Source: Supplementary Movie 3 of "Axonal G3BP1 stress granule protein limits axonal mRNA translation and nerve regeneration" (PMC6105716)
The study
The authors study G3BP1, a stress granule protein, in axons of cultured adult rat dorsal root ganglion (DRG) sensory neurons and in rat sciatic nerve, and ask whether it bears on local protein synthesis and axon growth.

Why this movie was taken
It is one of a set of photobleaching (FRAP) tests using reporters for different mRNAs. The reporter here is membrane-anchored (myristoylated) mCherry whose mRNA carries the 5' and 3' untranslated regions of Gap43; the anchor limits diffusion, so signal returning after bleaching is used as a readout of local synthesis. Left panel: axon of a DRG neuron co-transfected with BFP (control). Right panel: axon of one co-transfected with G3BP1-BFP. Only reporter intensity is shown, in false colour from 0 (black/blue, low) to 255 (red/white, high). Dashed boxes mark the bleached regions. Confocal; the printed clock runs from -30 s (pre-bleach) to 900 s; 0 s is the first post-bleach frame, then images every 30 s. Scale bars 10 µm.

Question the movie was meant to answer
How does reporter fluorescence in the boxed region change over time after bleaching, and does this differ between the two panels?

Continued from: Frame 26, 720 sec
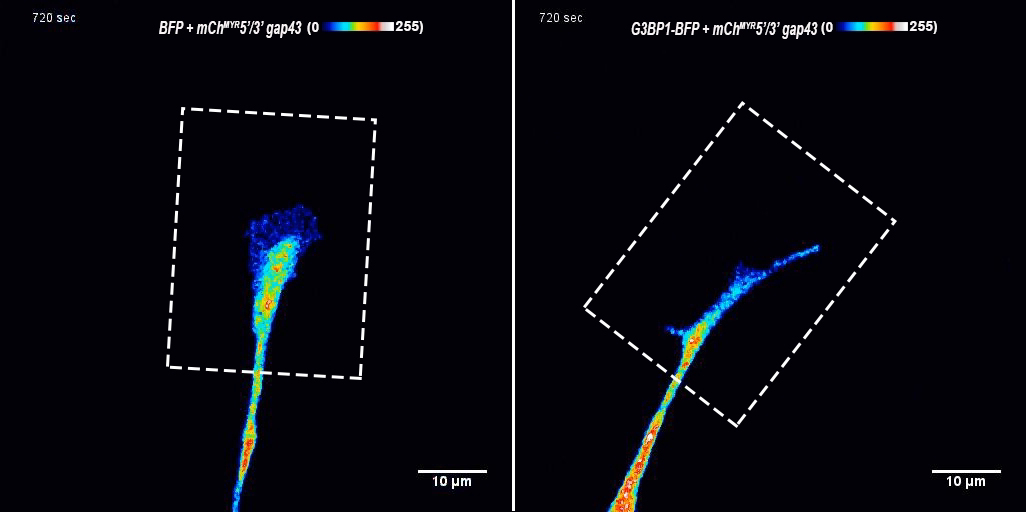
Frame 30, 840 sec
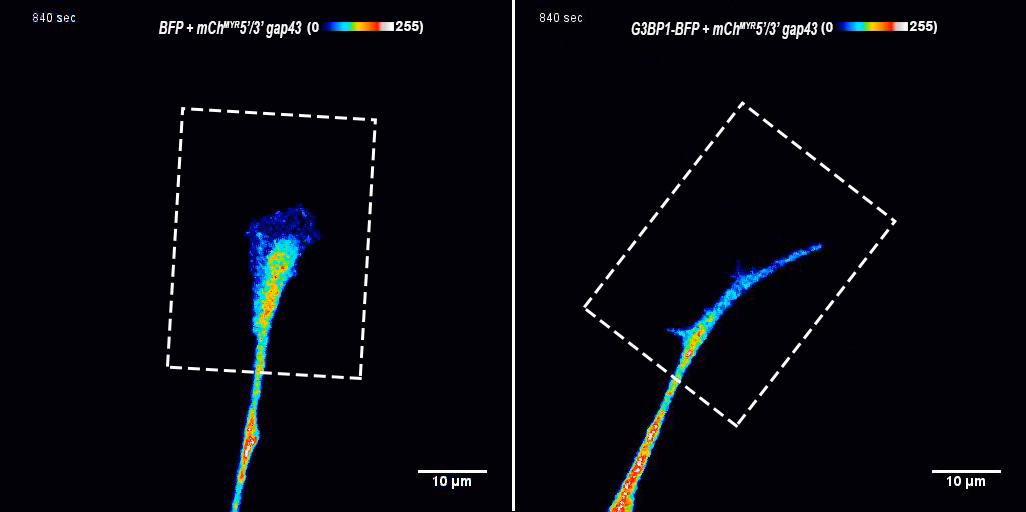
The control growth cone is now gaining only slowly, from about 58 to 60% of its starting signal: reporter arriving or being made there slightly exceeds what spreading and imaging bleaching remove. Bright spots come and go 8-16 µm past the box edge, and the lamella does not advance. The varicosity behind it shows only flecks of saturated signal from 750 s, then a clear core by 840 s, and bulges on one side, while the shaft ahead changes little. That fits repeated holding and release of cargo, and a fuller varicosity without a matching gain in the cone shows the two are not tightly coupled.

The G3BP1 axon is redistributing its reporter while its total slips from about 56 to 54%. Its base dims a little, its mid-process widening narrows to a small spike, and the long-dim stretch of the slender process fills in, so the process becomes smoother and more continuous, probably as membrane and reporter spread along it. The side spur lengthens briefly at 750 s, then shortens, like an exploring filopodium. The outer half of the process has now regained about three-quarters of its own starting signal, at least as large a share as the control's centre, so the falling total reflects the part of the tip nearer the shaft, where reporter is being passed on, bleached or replaced too slowly.

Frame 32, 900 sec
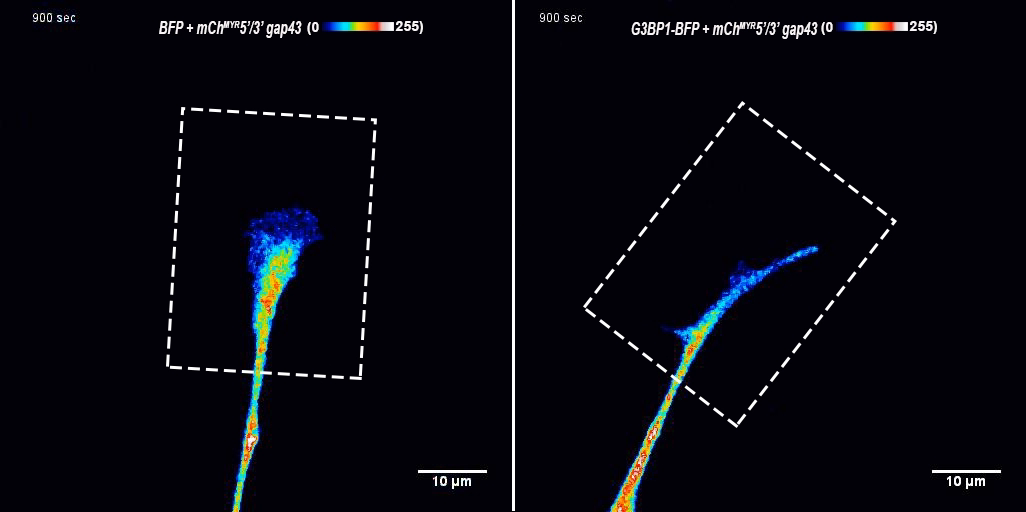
The control growth cone is still gaining a little reporter as it redistributes it, reaching about 64% of its starting signal. Its brightest zone, about 15 µm past the box edge at 840 s, is replaced from 870 s by a patch about 10 µm in, and the neck brightens by about a fifth, while the lamella changes shape without advancing. The varicosity briefly loses its saturated core, then forms a compact one, consistent with intermittent cargo passing through.

The G3BP1 axon gains nothing clear and ends at about 53% of its start: its base dims slightly, its mid-process spike broadens again and its tip draws back by less than 1 µm.

Over 15 min both tips have refilled substantially, so extra G3BP1 has not abolished recovery of this Gap43 reporter. The courses differ: the G3BP1 tip refilled the larger share of its signal at first and stopped gaining after about 5.5 min, while the control filled more slowly but kept climbing, overtaking it at around 10 min. Slow maturing synthesis present only in the control could do this. So could the G3BP1 shaft fading to about two-thirds of its starting signal while the control shaft was kept supplied. One axon per condition, without a translation inhibitor, cannot separate local synthesis from shaft supply.

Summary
Adult sensory axons supply their tips with membrane protein from the shaft and can also translate mRNAs locally. Here, newly visible Gap43-UTR mCherry could come from either source. Both tips were well stocked at -30 s and nearly emptied of fluorescence at 0 s. By 30 s reporter reappeared continuous with each shaft and faded distally, before new mCherry should have matured, so early refilling was mostly supply from the shaft. By 120-300 s signal had returned to the control growth cone and along the slender G3BP1 tip, which regained the larger share of its own starting signal. The G3BP1 tip stopped gaining after about 330 s; its base then dimmed while the distal process kept filling. The control kept climbing slowly to 900 s, and by 600 s its centre was as bright as the neck. This fits delivery into a membrane-rich centre or maturing local protein. Neither tip advanced, but both stayed intact.

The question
Reporter returns substantially in both boxes, fast at first and then more slowly. Relative to each box's own start, the control reaches about 25% at 120 s, 47% at 300 s, 57% at 600 s and 64% at 900 s; the G3BP1 axon reaches about 33%, 55%, 56% and 53%. Extra G3BP1 therefore comes with faster early refilling and a lower, earlier plateau, with a small final difference. The G3BP1 distal process regains about 70% of its start and its swollen base a little over half; the control neck and centre regain about 70-85%, its thin margin under half. Measured the same way, the companion movies differ far more: about 130% versus 35% for the Nrn1 reporter and 65% versus 9% for the Impβ1 reporter (control versus G3BP1). In these axons, Gap43 recovery is thus relatively spared. The movie answers the question partly: recovery is clear, a translational difference is not. Clipped G3BP1 starting signal, which makes its percentages upper limits, unlike tip shapes, single axons and no translation inhibitor limit the comparison.

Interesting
First, reporter spreads fast for an anchored protein: its faint front reaches almost 20 µm by 30 s. A simple diffusion estimate using each axon's pre-bleach profile needs roughly 1.5-3 µm²/s, somewhat above the 0.8-1.1 µm²/s measured for two lipid-anchored proteins in other cells (PMC7563750). Lateral diffusion could therefore do much of the early refilling, with a poorly anchored or vesicular fraction adding to it. Confidence is moderate. Compare a non-myristoylatable mutant, and image every second with a translation inhibitor.

Second, the control varicosity repeatedly gains and loses its saturated core (present 0-150 s and 600-690 s, absent 180-450 s and at 720 s, clear again at 840 and 900 s). It may hold and release membrane cargo before the growth cone. Confidence is moderate for the fluctuation, low for the mechanism, since focus could contribute. Track vesicle and microtubule markers in fast z-stacks, with kinesin or dynein inhibited.

Third, the G3BP1 shaft outside the box loses about two-thirds of its saturated area by 480 s, much of it between 270 and 480 s, as the tip stops gaining. The shaft may be losing reporter to the tip or to imaging bleaching, and a fading supply could set the plateau without any change in translation. Confidence is high for dimming, low for its cause. Image unbleached G3BP1 axons identically.

